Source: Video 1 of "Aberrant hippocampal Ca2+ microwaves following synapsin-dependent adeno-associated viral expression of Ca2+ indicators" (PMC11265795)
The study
The authors deliver genetically encoded calcium indicators to the mouse brain with adeno-associated viruses (AAV), a common way to record neuronal activity, and use in vivo two-photon imaging to look at activity in different brain regions, at different times after injection and with different indicators, virus doses and expression methods.

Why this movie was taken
It is an example recording from a mature C57BL/6 wildtype mouse about 4 weeks after AAV1 carrying GCaMP6s under the synapsin promoter was injected into the hippocampus. GCaMP6s is a calcium sensor, shown in greyscale (brighter when calcium rises). Single panel: hippocampal CA1, stratum pyramidale (cell body layer), about 100 µm below the hippocampal surface, seen through an implanted window. Field about 600 x 600 µm (roughly 2.3 µm per pixel here). Excitation 940 nm; acquired at 15 frames/s, played at 5 times acquisition speed. No clock or scale bar is printed; about half of the file's frames are repeats.

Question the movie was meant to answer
What does calcium activity in CA1 look like, in space and time, about 4 weeks after this viral injection?

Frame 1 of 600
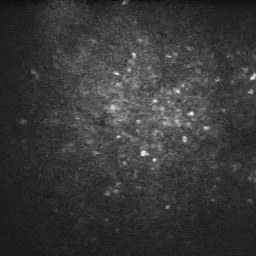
The pyramidal cell layer of CA1 is in a sparse, unsynchronised state here: a few dozen scattered cell bodies, each about 10-15 µm across, stand out from dimmer neighbours, with no cluster of adjacent somata lit together. The layer holds densely packed pyramidal neurons plus some inhibitory interneurons. Known work shows that CA3 and entorhinal inputs drive the pyramidal cells, while weak recurrent excitation and strong inhibition normally keep only a small fraction active at once.

When a neuron spikes, voltage-gated channels admit calcium. GCaMP6s, a calmodulin-based sensor, binds it and brightens, then fades with a half-decay of roughly 0.5-2 s when virally expressed (cortex, PMC4177405), so it reports a slowed trace of firing. The synapsin promoter drives it in neurons generally, and after four weeks expression should be substantial. Because the sensor also binds calcium itself, high expression could affect the cells it reports on.

The hazy signal between somata, strongest centrally, probably combines neuropil and out-of-focus cells; the dim margins may reflect less expression, tissue curvature or uneven illumination rather than silence. One faint, diffuse glow without resolvable cells already lies at the upper margin, and one frame cannot say whether it is resting fluorescence or activity. The recording asks whether activity stays scattered among individual neurons or becomes organised across neighbouring cells over time.

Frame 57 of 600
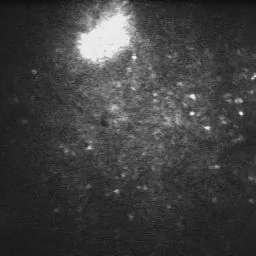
A compact population of neighbouring CA1 neurons has entered a large, shared calcium rise, while the rest of the layer stays sparse. The rise did not begin in place: the faint haze present at the upper margin from the start drifted some 60-80 µm, mostly along that margin and only slightly inward, brightening as it went. It then brightened abruptly into a saturated patch about 110 µm across, whose inner border has advanced roughly 40 µm since saturation began. A travelling event was therefore probably already under way in dim or poorly focused tissue. Somata and neuropil probably both contribute, but saturation hides individual cells.

Elsewhere, neurons still brighten and fade independently, some persisting and others replaced. This turnover confirms that many of the scattered bright cells are active rather than just strongly labelled. One soma beside the advancing border was bright early, dimmed, then relit sharply as the patch approached. It may be an early recruit, although it had also been active earlier on its own.

Gradual, contiguous spread argues against place-cell firing or sharp-wave ripples, which recruit distributed cells. Local excitation escaping inhibition, extracellular potassium or glutamate, or gap junctions could carry it; sensor-related calcium disturbance might predispose the tissue. Early spreading depolarisation or a focal seizure remains possible.

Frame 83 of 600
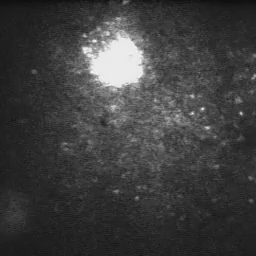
The shared calcium rise is now a travelling wave: CA1 neurons ahead of it are recruited while those behind recover. The saturated patch stays about 120 µm across, but its leading border has moved roughly 60 µm deeper into the field, unevenly, with a slow creep, a jump of nearly 30 µm, then a near halt. Just before the jump, a few spots lit along one flank and were then absorbed, suggesting neighbours reaching threshold together.

Behind the wave, the glow breaks into separate bright somata, so cell bodies take part and calcium is falling at different rates from cell to cell. Probably each neuron is released by calcium extrusion and reduced excitability or returning inhibition. This bounded, moving shape weakens the case for an ever-expanding focal seizure or spreading depolarisation, but the carrier remains unknown.

Distant neurons still flicker individually. A second faint haze has drifted inward from another edge, resembling the first wave's precursor; it may be an out-of-focus wave.

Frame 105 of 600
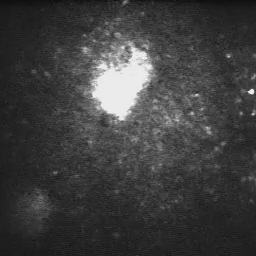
CA1 neurons keep carrying the wave inward, but recovery now catches up with recruitment. The leading border advances nearly 80 µm, again in bursts separated by slower stretches, and narrows to a point. One flank barely shifts while the other spreads about 25 µm, so recruitment favours some paths, perhaps reflecting local connectivity, inhibition or expression level.

Behind the front, calcium falls unevenly. A notch of dim, separately visible somata cuts into the saturated patch beside an arm of cells that stays bright longer. The patch swells slightly, then shrinks. Recovered cells do not relight despite active neighbours, consistent with a refractory period or restored inhibition that keeps the wave moving forward.

The second haze travels almost 50 µm inward and brightens, remaining compact and without resolvable somata. This strengthens the reading that it is a second wave, probably out of focus, about 350 µm away. Elsewhere single neurons still switch on and off, including one intensely bright soma near the far edge.

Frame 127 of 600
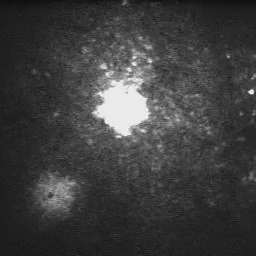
CA1 neurons along the wave's shoulders are now catching up with those at its tip. The leading point pauses while cells beside it light, blunting the front, and then recruitment advances about 40 µm in two main steps. The last step throws out a new narrow protrusion, with a few neighbouring cells bright beside it. Recruitment therefore probably alternates between small groups crossing threshold ahead and lateral filling.

Behind, the bright arm falls apart into separate somata, some glowing longer than the surrounding neuropil, so calcium clearance, or continued firing, differs between cells. Recruitment and recovery nearly balance, leaving a patch about 130 µm across.

The second wave moves roughly 60 µm inward, widens and brightens. A dark spot about 13 µm wide stays put as the signal passes around it, probably an unlabelled cell or small vessel. Such detail weakens my out-of-focus explanation: weaker expression could also make this wave dim. The two waves are now about 250 µm apart and converging, with no visible link between them.

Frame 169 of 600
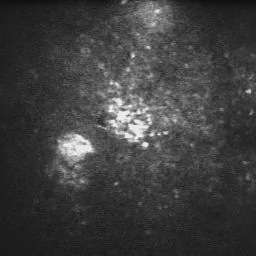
Recruitment in the first wave fades while recovery continues, so the wave is dying in place. Its leading border gains only about 25 µm over the first half of the interval and then stops. Dark gaps open across the patch, and the saturated area breaks into bright somata and clusters. A few cells just beyond the border light up singly without drawing in their neighbours, so local drive probably no longer overcomes inhibition or reduced excitability there.

The second wave travels about 120 µm. It brightens as it moves, dims during a pause, then abruptly recruits a patch about 55-60 µm ahead and nearly halts again. Resolvable somata linger behind it, so my out-of-focus explanation no longer holds: CA1 cells in this plane take part. The waves' edges are now about 45 µm apart and have not merged; a thin process, probably a neurite, lights between them only at the end.

A third glow containing bright somata has appeared at the upper margin, probably a new wave entering, so these events recur.

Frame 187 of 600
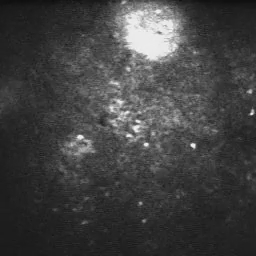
A third group of CA1 neurons is now fully recruited as the first two waves collapse, confirming the glow at the upper margin as a new wave. The glow first spreads about 50 µm inward, then a small cluster on its leading flank saturates. Neighbours fill in around that cluster until the patch is about 120 µm across, while the front creeps another 25 µm or so. Separate somata and dark gaps at its rear suggest that recovery is already beginning there.

The second wave fades where it halted, leaving one bright soma in dim neuropil, and the first shrinks to scattered bright cells. The tissue between them never lights as a patch, so they did not end by visibly colliding; surrounding inhibition or low excitability probably stopped each one.

One distant soma switches on and stays bright, without recruiting its neighbours, so one active cell is not enough to start a wave. A faint haze at another margin may herald a fourth.

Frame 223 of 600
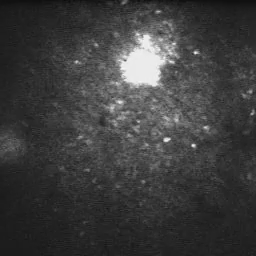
CA1 neurons now carry the third wave away from its entry margin by the same rule as the first: recruitment ahead, recovery behind. The leading border advances about 60 µm, more steadily than the jumpy first wave. The saturated patch shrinks from about 125 to 100 µm wide as its rear breaks into a bright arm and separate somata. Those cells do not relight, again consistent with refractoriness or restored inhibition.

A few somata light just beside the front before one flank expands about 25 µm and engulfs them, so small groups probably reach threshold before their neighbours fill in. The wave has also moved into tissue that the first wave used: by the end nearly two-thirds of the active patch lies where the first wave had been saturated, typically more than 100 frames earlier. That tissue can therefore be recruited again after a pause, and any refractoriness is temporary.

The second wave's territory has returned to near background. The faint haze at another margin has brightened and shifted roughly 110 µm, mostly along that margin, strengthening the case for a fourth wave. Elsewhere individual neurons still switch on and off independently.

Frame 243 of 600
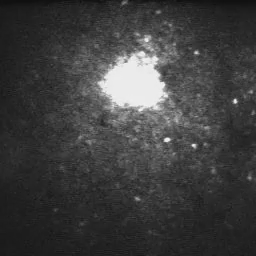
CA1 neurons are now joining the third wave faster than those at its rear recover, so the active population roughly doubles in area. The leading border advances about 55 µm, but less steadily than before, with a step, a brief halt, then further progress. One flank also spreads about 50 µm, in two bursts separated by a pause, while the opposite flank stays put. This bias again suggests that local connectivity, inhibition or expression steers recruitment.

The front swallows somata still glowing from the first wave, and about three-quarters of the active patch now lies where the first wave had been saturated. Re-recruitment thus reaches well inside the old territory, not just its border. Saturation hides each cell's new response, so the same neurons need not all be firing again. At the rear, the bright arm fades to an isolated soma, and gaps later open in the adjoining patch.

The haze at the other margin slides a little further along it and fades without turning inward. Having moved well over 100 µm in all, it was probably a dim wave skirting the field, mostly outside it or in weakly labelled or poorly focused tissue. A distant soma lights without recruiting its neighbours.

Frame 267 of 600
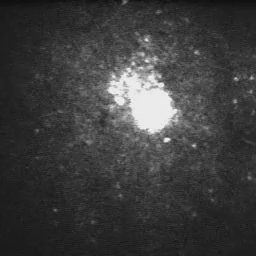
The third wave nearly stalls, then a small group of CA1 neurons at one corner of its front relaunches it. At first the border barely advances while the rear breaks into separate somata and dark gaps open inside the patch, much as when the first wave died. The corner then pushes out a tongue about 50 µm wide, which advances fairly steadily by roughly 50 µm and fills sideways into a new saturated patch about 100 µm across.

Recruitment has therefore narrowed and been rebuilt rather than continuing along the whole front. The other part of that front never advances and recovers into bright somata and clusters, so excitability or inhibition probably differs over tens of micrometres. Stalling alone does not doom a wave if one group still crosses threshold.

A soma about 15 µm ahead was already bright, so it is not evidence of recruitment. Two distant somata switch on and others fade without drawing in neighbours.

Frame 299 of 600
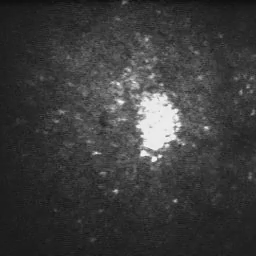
The relaunched third wave advances, then stalls again, and a small group of CA1 neurons lights just ahead at the end. The front moves about 40 µm over the first two-thirds of the interval, engulfing the already bright soma, and then halts while recovery catches up. Beside the front, three or so somata saturate together across a narrow dim gap. This fits the earlier picture of small groups crossing threshold before their neighbours fill in, but it is too soon to tell a new relaunch from the isolated flares seen as the first wave died.

The abandoned part of the old front returns almost to background, with only a few somata lingering and none relighting. The flank facing it retreats about 20 µm, leaving a patch about 130 µm long and 90 µm wide. Dark gaps open first at its rear and then throughout it, so calcium clearance is probably overtaking new recruitment.

Outside the wave, a soma about 60 µm to its side switches on and stays lit without drawing in neighbours.

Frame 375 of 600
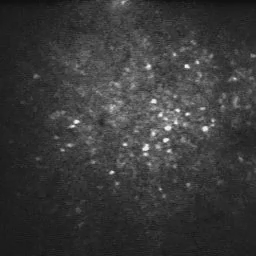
The third wave dies where it stalled, and firing in CA1 returns to scattered single neurons, which then become more numerous than before. Recovery is quickest in the first half of the interval: the saturated patch opens into a mesh of bright somata, then separate cells, its neuropil glow fading faster than many cell bodies. The somata seen lighting ahead of the front stay bright for a while, and a second cluster, about 25 µm wide, flares beside them. Both fade without filling in, so they were isolated flares rather than a relaunch; groups crossing threshold are not sufficient when surrounding tissue is inhibited or poorly excitable.

Later, a soma near the patch's rear and a pair near its front brighten within territory the wave had occupied. Individual neurons can therefore respond soon after recovery, so lasting refractoriness is unlikely to silence every cell; restored inhibition may better explain why they recruit no neighbours. In tissue the waves have not saturated, the number of bright somata rises two- to threefold over the interval, passing the level at the start of the recording. Excitability or input across the layer has probably risen, although no patch results from this firing itself.

At the end, a haze brightens at the upper margin, nearer the first wave's path than the third's entry, and may be another wave approaching.

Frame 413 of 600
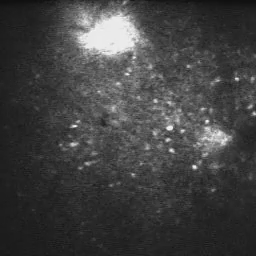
CA1 neurons at the upper margin are recruited into a fourth wave. Its first saturated patch lies almost wholly on ground the first wave crossed early on, and barely overlaps the third wave's entry about 80 µm away. This tissue has therefore regained its excitability, and the margin may be a favoured route. Calcium first rises as a broad haze that spreads slowly inward. It then condenses into a brighter core and abruptly saturates. The patch is now nearly 150 µm wide; in its last step it gains about 20 µm inward and 25 µm along one flank, far less on the other. A soma just ahead has been lit since early on and is now fading, so it is not an early recruit.

About 250 µm from the fourth wave's edge, a second group ignites. It starts as a spot roughly 20 µm wide at the border of a dark, probably unlabelled zone, creeps outward, then spreads abruptly inward over the last few frames to fill a patch about 85 µm across. Bright spots still stand out within it, and the tissue between the two groups stays sparse. Direct contiguous spread in this plane therefore cannot link them; they may start independently, share an input, or connect outside the plane. A small hazy group about 35 µm away brightened and dimmed first, possibly as a precursor. Whether this patch will travel is not yet clear.

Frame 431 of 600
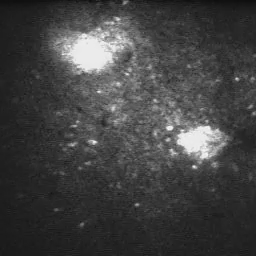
CA1 now carries two travelling waves at once: the fourth wave leaves its entry margin, and the second group becomes a fifth. The fourth barely moves at first, then its front advances steadily by about 35-40 µm. Recruitment favours one leading flank, while the opposite rear flank breaks into separate bright somata. The saturated patch narrows from nearly 150 to about 100 µm as recovery outpaces recruitment. Neuropil beside the recovering flank looks darker than its surroundings, perhaps from local suppression, although weakly labelled tissue could look the same.

The fifth group first fills in and saturates almost in place, then slowly spreads its inner border, gaining about 45 µm overall. Its outer side later regains dark gaps, so ignition precedes travel. Several somata just ahead were already bright, so they are not clear recruits.

The intervening tissue stays sparse, about 240 µm wide, so there is still no visible in-plane link. A few distant somata switch on singly, showing that sparse firing continues alongside the waves.

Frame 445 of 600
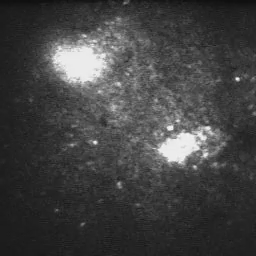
Both waves keep travelling, but CA1 neurons balance recruitment against recovery differently in each. In the fourth, cells light along the inner border and the leading flank at a fairly steady pace, advancing about 25-30 µm inward and 35 µm sideways. The opposite sides dim by a similar distance, so its active population stays about 120 by 85 µm as it veers along the layer.

The fifth wave barely moves at first, then its front advances nearly 45 µm, mostly in the second half. It engulfs somata that were already lit, but skirts one bright soma on its flank. Behind it, cells recover into a ring of separate bright somata around darker neuropil, which confirms that this group now travels rather than flaring in place.

The dark neuropil beside the fourth wave stays put as the wave leaves, favouring weakly labelled tissue over moving suppression. Because the fourth veers sideways, the gap between waves closes only slightly, with no visible bridge. Far ahead, one soma brightens alone.

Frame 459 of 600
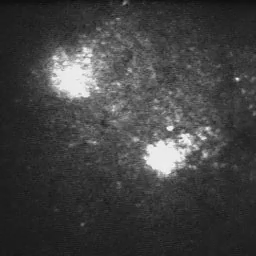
CA1 neurons along the fourth wave's inner border are now the ones being recruited, so the wave turns from veering sideways to heading deeper into the field. That border advances roughly 35 µm, mostly early, then halts before a smaller step. The flank that had been leading barely gains. The opposite flank retreats, and the rear opens into separate bright somata, so recovery outpaces recruitment and the saturated core shrinks to about 85 µm. Such steering again suggests local differences in excitability, inhibition or expression rather than uniform diffusion of a signal.

The fifth wave recruits about 30 µm further on its inner side, also fastest early. Its core becomes rounder, trailing a chain of somata that stay bright while the neuropil between them darkens. The bright soma it skirted stays lit but separate, and a cell ahead brightens modestly without its neighbours.

The waves are now about 180 µm apart with no recruited bridge between them. Several isolated somata elsewhere fade.

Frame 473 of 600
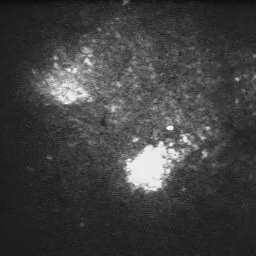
CA1 neurons now treat the two waves oppositely: recruitment fails in the fourth while the fifth grows. The fourth gains only about 10-15 µm at its inner border, mostly early. Its whole core then loses saturation and opens into somata and a fading neuropil glow, brightest along the last-recruited border. Recovery is thus overtaking a front that no longer advances, as when the first and third waves died, although a relaunch cannot yet be excluded.

The fifth wave first pushes out a point of recruited cells along one flank. That point then slows, and cells on the inner flank fill in beside it, blunting the front. The border gains about 40-45 µm overall and the active patch reaches roughly 105 by 90 µm, while somata behind it keep dimming. Two bright somata on its flank remain separate from it.

The waves are still about 170 µm apart with no bridge, so the fourth is not failing through visible collision. Local inhibition or low excitability is more likely.

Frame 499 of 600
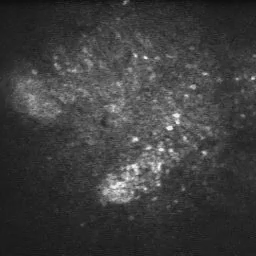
CA1 neurons still carry both waves early in this interval, but recruitment stalls in both at about the same time. The fifth advances roughly 55-60 µm into dimmer tissue, then nearly halts while its core loses saturation and becomes a mesh of somata and dark gaps. Cell bodies recover patchily from rear to front, so calcium clearance is overtaking recruitment as before earlier waves died.

The fourth did not simply fail in place, as I suggested. As its old core fades, a hazy patch about 110 µm across arises on its outer side, shifts around 40 µm along and toward the margin, then stops and dims. This is probably the same wave turned aside into weakly labelled tissue or partly out of focus, since few somata resolve within it.

The near-simultaneous stalls could reflect a shared rise in inhibition or coincidence; no recruited bridge joins the waves. Several separate somata switch on elsewhere, including two beside a long-lit cell behind the fifth wave, so firing elsewhere is not silenced.

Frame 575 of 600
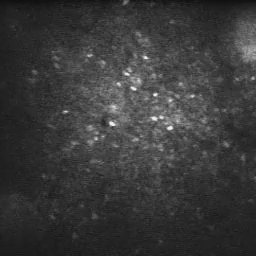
CA1 neurons relaunch the fifth wave, so what I read as a terminal stall was only a pause. Cells ahead of the slowed front fill a compact patch about 105 µm across while the old mesh of somata recovers behind it. The leading edge then travels more than 200 µm to the margin, fastest at first, as the patch broadens to about 130 µm, dims and fades. Few somata resolve within it, and a fixed dark spot, probably a vessel or unlabelled cell, appears as it passes. Weak expression or tissue curving out of focus could explain the dimming, and the wave may continue beyond the field.

The fourth wave restarts at almost the same moment, but only briefly: its hazy patch steps about 30 µm closer to its own margin, brightens slightly, then fades there. Near-synchronous pauses followed by near-synchronous restarts keep a shared change in inhibition or input possible, although two waves are few and coincidence is not excluded. Their different ends may simply reflect how much excitable tissue lay ahead.

Sparse firing then picks up across the central layer, with new somata lighting singly or in small groups that recruit no patch. By the end, a hazy patch about 100-120 µm long has appeared at another margin, probably a sixth wave entering, so the tissue still generates these events repeatedly.

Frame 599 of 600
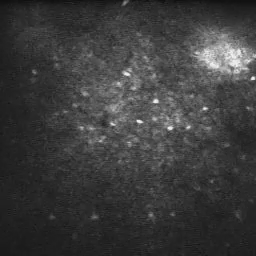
CA1 neurons at the margin are now being recruited into a sixth wave, confirming that the haze was a wave entering. The group first broadens and brightens, then holds its border nearly still while bright points appear within it. Its front then jumps roughly 50 µm inward before slowing again. In all it gains about 90 µm, leaving a granular active patch about 130 by 95 µm. As before, ignition precedes travel, and recruitment probably comes in bursts as small groups reach threshold together. One soma on its flank brightens strongly but stays separate.

In the central layer many somata fade while a few others light singly, so sparse firing continues alongside the wave.

The recording ends before this wave's fate is clear. At four weeks, this CA1 shows ordinary-looking sparse firing interrupted by repeated, bounded travelling waves. Sensor expression could predispose the tissue to them, but without a control this movie alone cannot establish that, nor identify what carries them.

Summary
CA1 neurons alternate between two modes. In one, scattered pyramidal cells and probably some interneurons fire independently, with calcium rising and falling cell by cell (frame 1, apart from a faint glow at the upper margin). In the other, neighbours are recruited together into a patch roughly 85-150 µm across, which travels as cells ahead light up and cells behind recover.

That early glow drifts along the margin and becomes the first wave, saturated by frame 57; it crosses inward and breaks up at about 154-187, alongside a second that jumps ahead and then halts separately. A third enters at about 158-187, stalls, relaunches from one corner (267), and dies by 375; meanwhile a dim glow skirts another margin (187-243). Single-cell firing then rises, and a fourth and fifth wave arise by 413, about 250 µm apart, and travel at once (445). Both pause near 499 and restart; the fourth makes one short step and fades by about 530, while the fifth runs to the margin and fades by about 575. A sixth is growing at the end (599).

Local excitation escaping inhibition, followed by refractoriness or returning inhibition, would explain these shapes, but that is inference. Times are file frames, because there is no printed clock and the conversion to seconds is uncertain.

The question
Four weeks after injection, calcium activity in this CA1 is sparse, asynchronous firing of single neurons, repeatedly interrupted by bounded travelling waves that recruit somata and neuropil together. Up to two or three groups can be active at once (169, 445), while isolated cells elsewhere keep flickering.

The movie answers the descriptive question clearly for this field. Frame 1 shows the sparse state; 169 shows recovery into separate somata; 299 and 445 show saturated patches; 599 shows another wave. It answers only partly beyond that: one short recording in one animal, without a clock, cannot give reliable speeds or typical frequency, nor show whether virus, sensor, surgery or the tissue itself causes the waves. The study's companion recordings show similar patches in wild-type CA3, in CA1 with a red sensor, and in epilepsy-model mice at 2 and 7 weeks, so they are not peculiar to this animal, CA1 or GCaMP6s. All those mice also received virus, so none is an untreated control. GCaMP can disturb L-type calcium channels (PMC5904127), one possible but untested route.

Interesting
1. Waves advance in bursts, stall and sometimes relaunch from a small group ahead (267, 575), whereas other local flares fail (375). Small groups may need to cross threshold against local inhibition; the near-synchronous pauses and restarts of two distant waves (499-575) hint at a shared influence, or chance. I am confident of the pattern, unsure of the cause. Test: image interneurons and pyramidal cells in separate channels, and locally silence interneurons.

2. The first, third and fourth waves all enter through the upper margin. The fourth starts on ground the first crossed (413), and about three-quarters of the third's patch at 243 lies where the first had been saturated, mostly more than 100 frames earlier. Favoured routes are possible, and refractoriness, if present, is temporary; confidence in the overlap is high, in routes moderate, from few events. Test: record for longer, map origins against expression level, and stimulate optogenetically at varied delays.

3. Neuropil often dims before somata, and some somata stay lit behind the front; as the third wave dies, the signal between somata halves by about frame 317 but the somata only by about 345. This could reflect slower somatic calcium clearance, continued firing or higher sensor content; saturation limits confidence. Test: use lower gain, a nuclear-excluded sensor with a reference fluorophore, and simultaneous electrophysiology, including DC recording to check for spreading depolarisation.

